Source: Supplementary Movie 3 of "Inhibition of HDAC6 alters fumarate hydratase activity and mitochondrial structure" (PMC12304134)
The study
The authors work with triple-negative breast cancer cell lines and ask how the deacetylase HDAC6, and its inhibitor BAS-2, relate to mitochondrial structure and metabolism. They use electron microscopy, super-resolution imaging, proteomics and metabolite tracing.

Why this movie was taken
Most of the imaging of HDAC6 location was done in fixed cells, so this is a live-cell follow-up. It shows human MDA-MB-231 breast cancer cells over-expressing GFP-tagged HDAC6 (green), with mitochondria stained by the membrane dye PKMito Orange (PKMO, red), whose uptake depends on mitochondrial membrane potential. The cells had been treated with 10 µM BAS-2 for 24 h; no untreated cell is shown alongside. Single panel, 15 frames, about 1 min apart (1.026 min given in the methods), so about 14 min in all. Imaged on a Leica confocal/STED microscope; which mode was used for this movie is not stated. No scale bar or clock is visible in the frames supplied.

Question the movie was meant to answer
Where is the HDAC6-GFP signal relative to the mitochondria in a living cell, and does this change over time?

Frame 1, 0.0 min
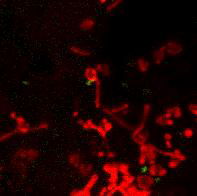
These breast cancer cells carry two players: mitochondria, which continually move, fuse and divide, and HDAC6, a mainly cytoplasmic deacetylase. In other work, HDAC6 deacetylates tubulin, which influences transport along microtubules, and binds ubiquitinated proteins, linking it to aggregate clearance and mitophagy. BAS-2 blocks its catalytic activity but need not remove the protein, so the movie asks where inhibited HDAC6-GFP sits relative to living mitochondria, and whether it stays there.

After 24 h of drug, many mitochondria are still well stained by PKMO, so they could take up the dye; because PKMO is released only partly and slowly on depolarisation (PMC9907107), this does not measure their potential now. They are varied in form: slender tubules, short rounded bodies, and a tailed, ring-like one that could be a swollen organelle in cross-section or a curled tubule, with a dimmer rounded neighbour. A crowded, strongly stained group is probably nearer the nucleus; fainter organelles may be less polarised or simply out of focus. Without an untreated cell, none of these shapes can be credited to BAS-2.

HDAC6-GFP is detectable mainly as a few small puncta. One abuts the ring-like mitochondrion and another occupies a gap beside the dense group, while others lie away from any stained mitochondrion. That shows proximity, not binding or import. The puncta may be HDAC6 assemblies or over-expression aggregates, and a dilute cytosolic pool could be below detection.

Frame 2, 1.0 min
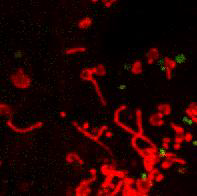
The mitochondria move and bend within a minute, so transport and membrane remodelling are still active after 24 h of BAS-2. The tubule attached to the ring-like mitochondrion swings to a new angle, and two knobbly mitochondria give way to slender tubules, one curved and one branched, by straightening, sliding along microtubules or a change of organelle in focus. Near the dense group, faint tubules now stand out as a branched network with a closed loop. Their paths were partly visible before and a large rounded mitochondrion appears elsewhere, so much of this probably came into focus rather than newly fused; the stronger PKMO need not mean higher membrane potential.

HDAC6-GFP puncta differ in how long they stay. The one beside the ring-like mitochondrion is gone, while one beside the dense group appears to persist, and a faint one lying free between the ring-like and upper-right mitochondria persists and brightens. More puncta now lie next to rounded mitochondria on the right, and one partly overlaps a tubule end. These could be brief contacts or chance encounters; movement through the focal plane could also produce them, and overlap does not show import.

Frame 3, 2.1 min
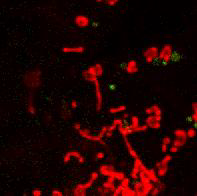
The mitochondrial network rearranges strongly within this minute. The closed loop beside the dense group is replaced by a single thin tubule leading to a branched junction, and a short rod now lies apart where the curved arm had been. Fission at the loop and arm, with sliding or pulling along microtubules, could produce this, but so could tubules tilting out of the focal plane, and one frame a minute cannot show the cut itself. Focus probably also explains the faded rounded mitochondrion on the left and the loss of its neighbouring curved tubule.

Several HDAC6-GFP puncta beside the rounded mitochondria at upper right keep their places as both shift slightly together. Tethering, shared cytoplasmic motion or sample drift could all explain it. The punctum lying free of mitochondria also persists and moves nearer the ring-like mitochondrion's tail, so staying visible does not require contact. The bright puncta by the dense group are lost or dimmed, while a faint one appears at the new junction; whether it moved there is unknown.

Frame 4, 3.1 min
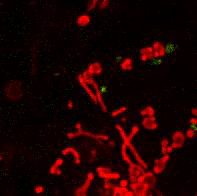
The network reorganises again near the dense group. Where one tubule ran to a branched junction, two now cross in an X and continue separately toward the group. A tubule is unlikely to split lengthwise, so two probably lay side by side or at different depths before; the single tubule in my last note may have been a pair. The X could be a true four-way junction or an overlap. The left-hand arm, previously almost joined to the junction by a beaded stretch, now ends short of it, consistent with fission at a constriction or with retraction.

The ring-like mitochondrion now carries two tails, again perhaps a second tubule entering focus.

The formerly free HDAC6-GFP punctum now abuts one tail: punctum and tail moved toward each other, which could be chance. Puncta beside the upper-right rounded mitochondria stay close as both shift the same way. Many other mitochondria also shift that way, favouring shared motion or drift over tethering. The faint junction punctum is gone, although mitochondria remain there.

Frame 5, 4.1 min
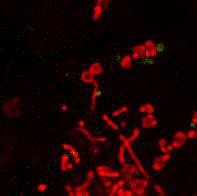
HDAC6-GFP and some mitochondria now travel together. Two rounded upper-right mitochondria move toward a third, and their two flanking puncta move by nearly the same distance, keeping their spacing. The third mitochondrion hardly moves and neither does the faint punctum beside it, so field-wide drift, which I favoured last time, cannot explain this; tethering or shared local transport is likelier. The punctum by the tail also stays close, now touching it, as the tail swings. A weak new signal overlaps an arched mitochondrion, but this does not show import.

The network keeps remodelling. One tail disappears, and the ring-like mitochondrion and its rounded neighbour, side by side since the start, again stand out as two hollow bodies. The lost tail may have retracted into the body at its base, or it left focus as that body came back in. A separate rod now lies in line with the X's shortened upper-left arm. It could be a fission fragment, though the lost tail or a focus change could also supply it. The neighbouring branched mitochondrion's left arm has faded to a trace, suggesting it tilted out of focus.

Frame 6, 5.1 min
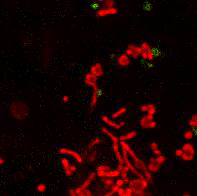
Beaded mitochondria exchange neighbours, and the X comes apart. On the right, the short chain that reached the large rounded mitochondrion now continues into the one below it, while the large one moves away carrying a small bud. Breakage at a constriction followed by fusion could do this, but contact alone may explain the new link. The X's upper-right arm is now a separate rod, and two tubules diverge from just below it. This makes overlapping tubules likelier than a true four-way junction, although fission is possible. A longer tubule alongside may include the neighbouring branched mitochondrion, now mostly gone from its old position.

HDAC6-GFP association is selective. The brightest upper-right punctum follows its mitochondrion and now touches it, but the signal below spreads and partly separates, so common transport does not hold for every punctum. The tail's punctum stays close. Two puncta appear near the top, one beside a mitochondrion that has swung sideways, the other free; both probably entered focus or the field. The arched mitochondrion's overlapping signal is gone, favouring transient overlap or noise.

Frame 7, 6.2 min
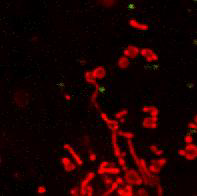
Separate mitochondria now line up end to end, so the network near the dense group is joining up as well as breaking apart. The ring-like mitochondrion's tail extends as a very thin tubule to the nearby rod, which meets the descending tubule through a small loop. Tip-to-side fusion could do this, but so could overlap or a connecting stretch entering focus; continuous PKMO does not show that matrix or membrane is shared. The X's former upper-right arm turns to abut another descending tubule, while a third is no longer distinct. The short chain near the dense group separates from its rounded neighbour, suggesting contact at most.

One HDAC6-GFP punctum still touches the tail as its mitochondrion reshapes, and another stays within about a bead's width of a small mitochondrial bead at the right edge, as it has since 2.1 min, supporting sustained proximity. The brightest upper-right punctum is lost from its mitochondrion, by release or focus change, ending a pairing that held for about four minutes while both travelled more than twice that mitochondrion's width. Several new puncta lie free, and those at the top cannot be matched confidently across the minute.

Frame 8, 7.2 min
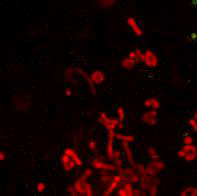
The end-to-end link between mitochondria comes undone, so last time's apparent joining was short-lived: contact, overlap, or a very thin bridge that broke or left focus. The tailed ring-like mitochondrion and its tail give way to a faint curved tubule arching the other way, either the same organelle uncurled or another entering focus, while its rounded neighbour keeps its ring shape. On the right, the chained mitochondria separate into an arch and a rounded body, consistent with fission or broken contact. At lower left, a rod and its rounded neighbour now meet in a horseshoe, so new contacts form as others are lost. PKMO dims across most of the field, near the dense group and far from it, as background and GFP noise fall too. A shared loss of detection is therefore likelier than depolarisation, with local defocus adding to it.

The HDAC6-GFP punctum followed beside the tail since 3.1 min is lost along with the tail, so that association lasted about three minutes at most in view. A punctum at the right edge, away from stained mitochondria, is still bright, so dimming alone does not explain the loss. A weaker one keeps its place beside the right-edge bead.

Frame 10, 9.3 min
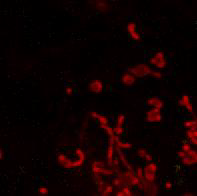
The mitochondria keep exchanging contacts, but some joins now outlast a frame. The lower-left horseshoe first comes apart, with one half trailing a tubule toward the dense group, then re-forms as an open, apparently continuous U. Separation, tail recoil and fusion at new ends could do this, as could rotation through focus. On the right, the arch and rounded body meet and stay together. Left arm, trunk and diagonal tubule again converge in an X, so they probably lie close together throughout. A dim, swollen body with fine tails appears beside the remaining ring-like mitochondrion, then is gone as a similar one appears between the upper-right mitochondria; they cannot be matched. The ring-like one fills into a disc of similar width, favouring a rounded, swollen organelle over a curled tubule.

The bright right-edge HDAC6-GFP puncta are lost, by bleaching, defocus or exit. At 8.2 min a thin streak of signal trails from the small mitochondrion near the swollen body's tail, then vanishes; it is as strong in the PKMO channel, so it could be a fine tubule rather than HDAC6. A weak punctum still sits beside the right-edge bead as both shift, now for about seven minutes, the longest association in view. Another faint one appears below that cluster without touching it.

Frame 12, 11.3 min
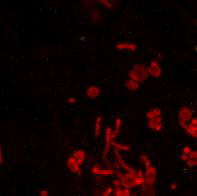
Outlying mitochondria move toward the dense group and gather into compact clusters. Those farthest out travel most, one short rod by more than a rounded mitochondrion's width in two minutes, while those near the group barely shift, so uniform drift cannot explain it; microtubule transport or cell-edge contraction could. The swollen upper-right body loses its tails and rounds up against its lower neighbour, then the ring-shaped one meets it, making a chain of three. Tail retraction could cause the rounding, as could defocus, and the contacts need not be fusion. The horseshoe breaks into a hook and a rounded body, then collapses into a lobed cluster. The X's left arm becomes a separate rod and stays so for two frames, which suggests fission, unless the arm only overlapped the trunk.

HDAC6-GFP puncta reappear at the right edge and are gone a minute later, so bleaching alone does not explain their earlier loss. The faint punctum below the right-edge cluster persists without touching it, while another appears free near the top. The signal beside the right-edge bead is gone although the bead remains, ending an association that had held for about seven minutes.

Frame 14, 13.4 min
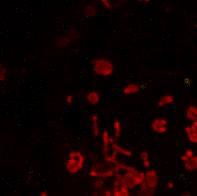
Mitochondria undo part of the clustering described last time, so some of that gathering was temporary contact rather than lasting fusion. The upper-right chain of three breaks up within a minute while long, thin tubules appear above it, one with a thickened, bright head. A minute later those tubules are gone and a swollen oval body with a short stub lies near that head's former position. A stretched mitochondrion may have recoiled and rounded up, but different organelles crossing the focal plane could look the same. On the right, where the lobed cluster stood, a two-beaded body first touches a rounded one through a narrow neck and then lies apart, consistent with fission or lost contact, unless the beads came from the broken chain. The lower-left cluster does not disperse: it stays compact and opens into a closed, ringed body, so that joining has lasted. The X's left rod also remains separate, strengthening the case for fission.

HDAC6-GFP stays sparse: one punctum now abuts the end of a short mitochondrion, probably a new encounter, while a brighter one lies free. A faint punctum remains below the right-edge cluster without touching it, so nearness again need not mean attachment.

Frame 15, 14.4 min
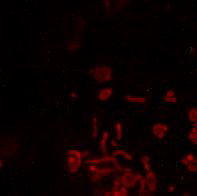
Mitochondria are still remodelling at the end of the movie. The diagonal tubule near the dense group bends into an arch, leaving a small fragment where its upper end had been, as fission could do; the fragment may instead be the bead already there. A thin tubule now reaches from the arch's base toward the lower-left ringed body, either pulled out along microtubules or newly in focus. The beaded mitochondrion beside the dense group meets its large neighbour, while the X's left rod and the two right-hand bodies stay separate, again favouring fission. PKMO drops sharply in most mitochondria together with background and GFP noise, so this cannot be read as depolarisation.

HDAC6-GFP loses its latest contact: the short mitochondrion gives way to a slender rod farther off, and the nearby signal, now barely above noise, does not follow. The punctum below the right-edge cluster persists at the same low level without touching, and a faint patch lies free at the right edge. Over 14 min, detectable HDAC6-GFP is mostly beside or away from mitochondria; its contacts last minutes, the longest about seven. Without untreated cells, BAS-2's contribution remains unknown.

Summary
Mitochondria form a changing population that is pulled along the cytoskeleton and can fuse, divide and swell, while HDAC6 is a mainly cytoplasmic deacetylase known from other work to modify tubulin. After 24 h of BAS-2, these mitochondria are stained by PKMO and remain active. Near the dense group, tubules cross in an X (3.1 min), line up end to end with the ring-like mitochondrion's tail (6.2 min), and separate again (7.2 min). Outlying mitochondria gather into clusters by 11.3 min; by 13.4 min the upper-right chain and right-hand cluster have come apart, while the lower-left cluster stays compact. Isolated rods and rounded bodies are prominent at the end (14.4 min), so fission is probable, though defocus and brief contacts explain some changes. HDAC6-GFP is visible as sparse puncta, clearest from 0 to 7.2 min. PKMO falls to less than half its starting level, with steps at 7.2 and 14.4 min in which background and GFP noise fall too, so bleaching, focus or detection, not depolarisation, is the safer reading, and late losses of HDAC6-GFP partly reflect it.

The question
The movie answers it partly. Detectable HDAC6-GFP lies mainly beside mitochondria or free of them: it abuts the ring-like mitochondrion at 0.0 min, flanks rounded mitochondria at 3.1 min, touches the tail at 6.2 min, and is scarce at 9.3 and 14.4 min. The relationship changes within minutes, with no steady build-up on mitochondria, but some pairings last. The brightest upper-right punctum travels with its mitochondrion from 1.0 to 5.1 min, and one signal stays beside a right-edge bead from 2.1 to 9.3 min; tethering or shared local motion would explain both. The tail's punctum stays close from 3.1 to 6.2 min, but that stretch of tail hardly moves, so it does not test attachment. Rare overlaps cannot show import, and a dilute or internal pool may be undetected. Without an untreated cell, the effect of BAS-2 cannot be judged.

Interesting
First, several mitochondria have bright rims and dimmer centres (0.0, 3.1, 6.2 min). They could be swollen, with the inner membrane pushed outward, or curled into doughnuts; in uncoupled cells, ring-like mitochondria proved to be indented spheroids formed within minutes and without fission (PMC5762872). Drug, light dose and depolarisation are all possible here. I am confident of the shape but not its cause. Z-stacks, correlative electron microscopy and untreated cells would test it.

Second, the right-edge HDAC6-GFP signal lies between two adjacent mitochondrial beads at 3.1 and 6.2 min and keeps within about a bead's width of one of them until 9.3 min. This might mark a contact or constriction site; confidence is low, as the beads may simply enclose cytoplasm. Faster imaging with DRP1 and an outer-membrane marker would help.

Third, the GFP signal is punctate with no obvious diffuse pool, although HDAC6 is usually cytoplasmic. HDAC6 staining is also punctate in the study's fixed BT-549 cells (Supplementary Movie 1), so over-expression aggregation is not needed to explain it. Yet puncta far from mitochondria also show some signal in the PKMO channel, about as strong as GFP by the end, so spectral overlap or autofluorescent lysosomes remain possible; I cannot choose between these. Endogenously tagged HDAC6, ubiquitin and LAMP1 markers, and GFP-negative cells would separate these.

